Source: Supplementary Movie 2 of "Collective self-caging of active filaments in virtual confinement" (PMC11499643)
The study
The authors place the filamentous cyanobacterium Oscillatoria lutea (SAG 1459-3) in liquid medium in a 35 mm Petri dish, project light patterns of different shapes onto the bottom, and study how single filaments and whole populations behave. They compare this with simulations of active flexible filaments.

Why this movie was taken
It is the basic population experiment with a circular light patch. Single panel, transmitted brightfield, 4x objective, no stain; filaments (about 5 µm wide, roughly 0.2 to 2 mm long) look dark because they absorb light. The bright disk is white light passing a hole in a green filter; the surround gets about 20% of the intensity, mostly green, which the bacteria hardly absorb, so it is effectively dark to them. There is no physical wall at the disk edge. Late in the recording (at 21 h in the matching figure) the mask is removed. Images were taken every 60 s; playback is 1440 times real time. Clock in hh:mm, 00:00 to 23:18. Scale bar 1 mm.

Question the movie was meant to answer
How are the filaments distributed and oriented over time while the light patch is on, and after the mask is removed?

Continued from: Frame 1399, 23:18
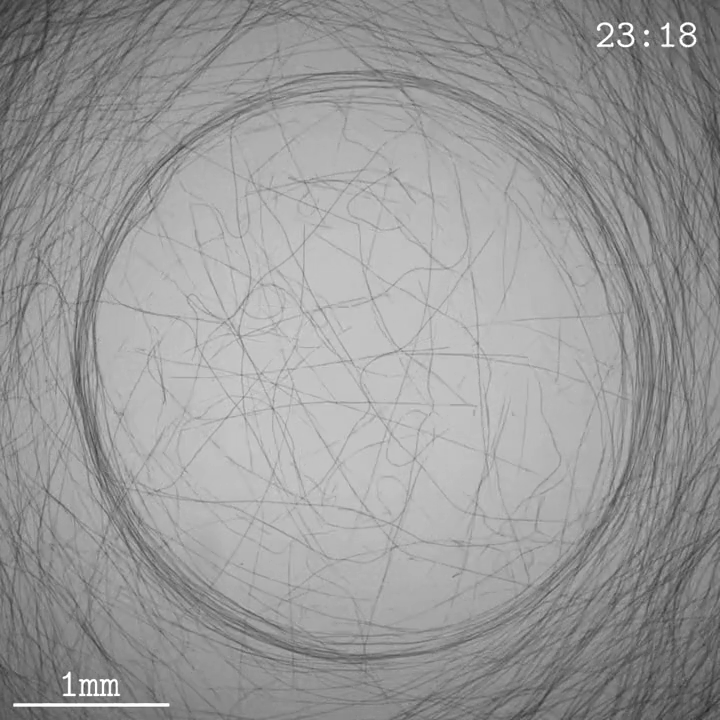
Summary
Oscillatoria filaments glide along their long axis, bend easily and slide over one another. They reverse on passing from light into dark, as the study's single-filament recording shows, so a purely optical boundary retains them. At 00:00 they lay at many angles, inside and outside the disk. By 02:45 the disk had filled several-fold, too fast for growth, and loose bands, begun by about 01:00, lay along its rim. These tightened from about 03:00 into a continuous, tangentially aligned ring by 07:21. The ring then held its place until 21:06 and slowly darkened, remaining thickest on the right flank, while the interior mesh kept rearranging and lost about two thirds of its peak coverage. Contacts there gave only passing tangles. Filaments moving along the rim seldom meet the dark, which probably explains their retention.

By 21:09 the mask was off and filaments were leaving along tangents. The ring had lost about half its darkness by 21:30 and had opened into strands by 22:18. From 21:18 the surround was denser than the interior, and the filaments kept spreading outward. At 23:18 faint strands still traced the erased circle. The light boundary therefore had to maintain the ring; most of it disperses quickly, but the last of its order fades slowly.

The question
The movie answers the descriptive question clearly. Under the patch, filaments first accumulate at all angles in the interior while alignment starts at the rim (00:00 to 02:45), then concentrate in a ring just inside the edge, parallel to it, around a criss-crossed and slowly emptying interior (07:21, 19:09). After mask removal they leave outward along tangents in both senses (21:09, 21:18), so density shifts to the surround while partial tangential order remains (23:18).

Two limits apply. Filaments show less contrast in the dim green light, so inside and outside densities cannot be compared exactly before removal; the emptying of the surround is real, since it was seen in unchanged light. Mechanism is answered only partly: reversals and individual paths are not resolved here. Other evidence points to a collective effect: single filaments back out of the dark without turning, and in the study's simulations non-steering filaments form such a ring when they can cross but only travelling clusters when they cannot. O. lutea filaments that meet at shallow angles sometimes align [PMC11578882].

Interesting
1. Strands still trace the erased circle two hours after release (23:18), when a filament gliding at about 3 µm/s could have covered over 20 mm. The study's simulated ring disperses after release without such a trace, and in this strain spontaneous curvature changes within about 8 min [PMC11578882], so neither the simulated rules nor remembered bending readily explains it. Slime tracks or shuttling by reversal could preserve this memory. The persistence is certain, the cause is not. Stain the slime, track single filaments, or add fresh filaments after removal and see whether they follow the old rim.

2. Filaments leave in both tangential senses (fans crossing at the lower left, 21:18). The ring may therefore be aligned without net circulation, its members shuttling or passing one another. I am fairly confident about the two exit senses, less about motion before release. Track a few fluorescently labelled filaments within the ring.

3. An interior mesh remains beside the ring for 20 hours, draining only slowly although a filament could cross the disk in under half an hour, and the loose layer on the ring's inner side thins and returns (16:12 to 21:06). This suggests exchange with a small net flow into the ring rather than permanent capture; my confidence is moderate. Photoconvert or label part of the ring and measure mixing, and test whether filament length or stiffness decides who stays.

